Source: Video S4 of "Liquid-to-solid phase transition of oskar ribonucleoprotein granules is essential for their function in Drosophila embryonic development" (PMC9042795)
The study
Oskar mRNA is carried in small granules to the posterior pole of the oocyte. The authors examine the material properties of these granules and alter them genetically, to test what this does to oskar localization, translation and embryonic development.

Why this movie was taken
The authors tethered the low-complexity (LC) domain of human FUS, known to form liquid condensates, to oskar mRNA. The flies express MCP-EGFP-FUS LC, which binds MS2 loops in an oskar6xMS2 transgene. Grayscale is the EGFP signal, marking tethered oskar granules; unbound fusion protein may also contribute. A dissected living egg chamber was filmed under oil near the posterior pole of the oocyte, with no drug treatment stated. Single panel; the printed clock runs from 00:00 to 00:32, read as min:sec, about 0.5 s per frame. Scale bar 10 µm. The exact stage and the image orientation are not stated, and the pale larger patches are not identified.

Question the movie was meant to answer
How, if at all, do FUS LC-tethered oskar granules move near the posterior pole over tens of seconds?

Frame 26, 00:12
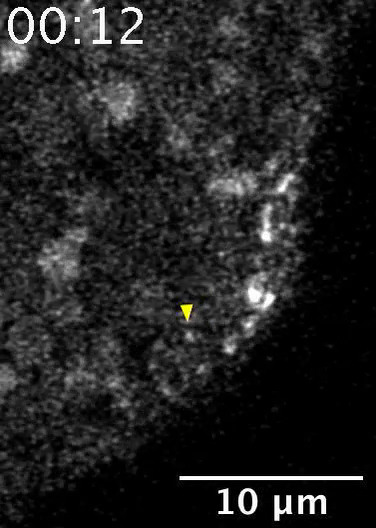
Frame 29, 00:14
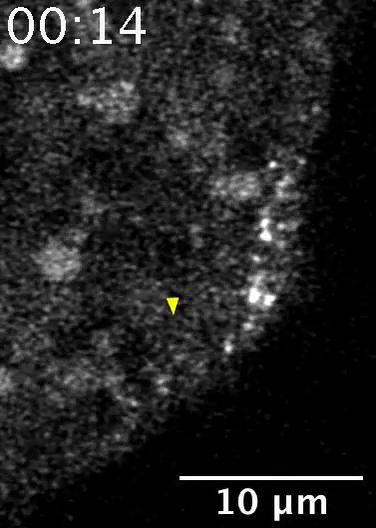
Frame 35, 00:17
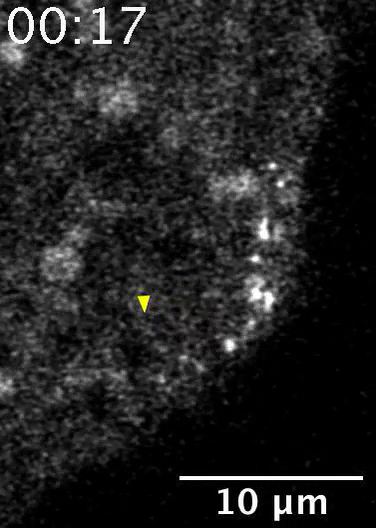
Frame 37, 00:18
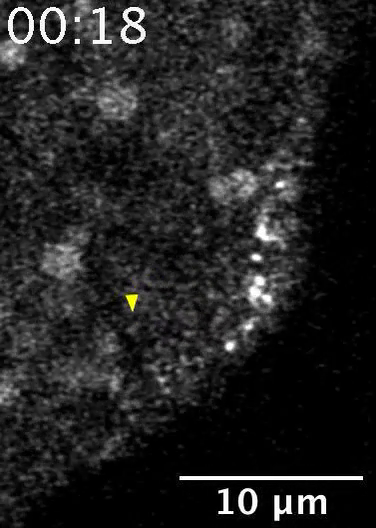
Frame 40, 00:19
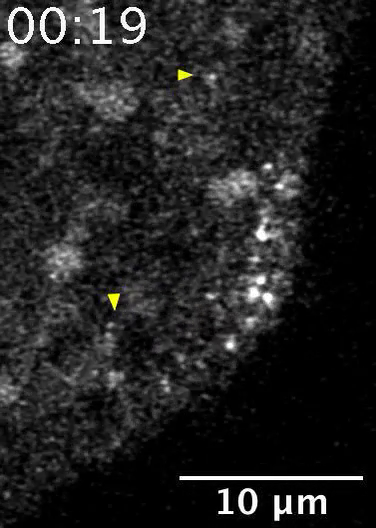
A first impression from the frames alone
A granule at the band's edge leaves and runs inward on a nearly straight line. Frames: one of two granules that had jittered in place shifts inward from about 11 s. It is seen again at 14.5–16.5 s and faintly at 19.5–20 s, all nearly on one line several micrometres long, with at least one pause, while its cortical neighbour stays put. Inference: positions that stay collinear across the gaps suggest a single filament track. That makes this the best candidate in the movie for a locally retained granule being picked up by a motor, rather than one already in transit. Known from other work: kinesin-1 can remove oskar from the cortex and myosin-V opposes it. Whether FUS LC tips that balance is not testable here. Identity across the gaps rests on the authors' arrowhead.

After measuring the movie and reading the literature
A parked oskar granule is carried off inward
In one movie, one oskar RNA granule that had jittered in place near the back end of a fly egg cell for about 12 seconds very probably then travelled about 5.6 micrometres inward in two nearly constant-speed runs with a one-second stop, while a neighbour stayed put.

One granule, in one movie, does what the first reader described. It stays within about 0.3 µm for 23 frames, starts inward at frames 24-25, and leaves an empty place. The kymograph shows residence, a faint run, a bright one-second stop and a second run: 0.64 and 0.81 µm/s, 5.6 µm net. Both legs beat every random chain tested. The neighbour stays visible and nearly still.

Three things speak against the stronger reading. First, in frames 28-30 alone the signal is no better than chance, and the granule reappears 0.5 µm to one side. Identity therefore rests on the emptied origin, the timing, the otherwise empty neighbourhood and matching brightness at the stop; I put it at 85%. Second, the granule was 2.6 µm inside the edge and looser than its neighbour, so it was not shown to be held at the cortex. Third, it was the only one of 17 bright residents seen to leave on such a run; a second candidate only drifted. No other opened movie repeats it (0 of 3, none a fair control).

What is seen is directed movement after a pause. What is untested is the filament, the motor, any anchor, and any effect of FUS LC. Microtubule transport is the natural explanation from earlier drug experiments, but straightness does not prove one filament, and resumption after a simple pause on a track explains the event as well as release from an anchor.

The source paper narrows the novelty. It states that FUS LC-tethered granules make directed runs, and arrows this one in the video, though Figure S7C plots three others. It also reports that large FUS LC condensates are loosely anchored and detach, in nearly all stage 10b egg chambers in Figure S8D against none of 8 in the 2xEGFP control. Its genotype is labelled as lacking the anchoring function in Figure 7C. Weak retention under FUS LC is thus already their result, at a later stage and larger scale.

The nearest earlier paper I opened, PMC2585615, found fast runs in all directions, as frequent near the posterior pole as elsewhere. Kinesin-1 removal opposed by myosin-V is established at population level, and posterior unbinding has been estimated. What remains is one resolved parked-then-leaving example: a small addition of a known kind.

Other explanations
1. Two granules: the first leaves the plane at f28, another enters at f30-31. About 15%. For: chance-level signal in f28-30, lateral offset. Against: otherwise empty neighbourhood, matched position along the path and matched brightness.
2. No anchoring: a transported granule paused on its track for at least 12 s and resumed. Not excluded; about 55% as the reading of the parked phase. For: position 2.6 µm inside the edge, loose before leaving, a second pause mid-run, run B parking for about 2 s, anchoring-deficient genotype. Against: nothing decisive; residence began before the movie.
3. Cytoplasmic flow or drift: under 3%.
4. Noise chain selected by the arrowhead: under 3% for the run as a whole; arrowhead pixels masked, both legs beat all nulls.
5. Split-off daughter: about 5%; dim in motion is for it, but the origin empties and the stop is at full brightness.

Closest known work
Nearest: PMC2585615 (opened, passages): oskMS2/GFP-Stau particles run on microtubules in all directions at up to 1 µm/s, as often near the posterior pole as elsewhere; 13% move actively in any 5 s. It already covers an inward run near the pole. Left as new: one resolved parked-then-leaving sequence with a still neighbour, in a FUS LC background.
PMC9042795 itself: FUS LC condensates detach at stage 10b. Differs: large condensates, later, no single-granule run.
PMC7112953 (opened, passages): kinesin-1 removes oskar/Staufen from cortex, myosin-V anchors it; population-level. No single departure in passages read.
PMC13692671 (opened, passages; preprint): ensemble Staufen posterior unbinding about 0.24 per min.
PMC3823658 and PMC10948360, opened, passages: dynein and kinesin-1 on oskar; bear on which motor.
PMC5286366, PMC10484445, PMC2705681, PMC10202831: search listing only.

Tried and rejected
Noise chain for the whole run (but the f28-30 gap alone is NOT above chance). My first early-run score of 4.54 included the bright parked frames and was compared with no matching null; replaced by the f26-31 test. Drift, bleaching. Arrowhead artefact (masked). Second lost resident at (269,156): tracked, it only drifted. S7C as plotting this run: rejected. Searches for a published single-granule departure found none; an abstract-level search cannot rule one out.

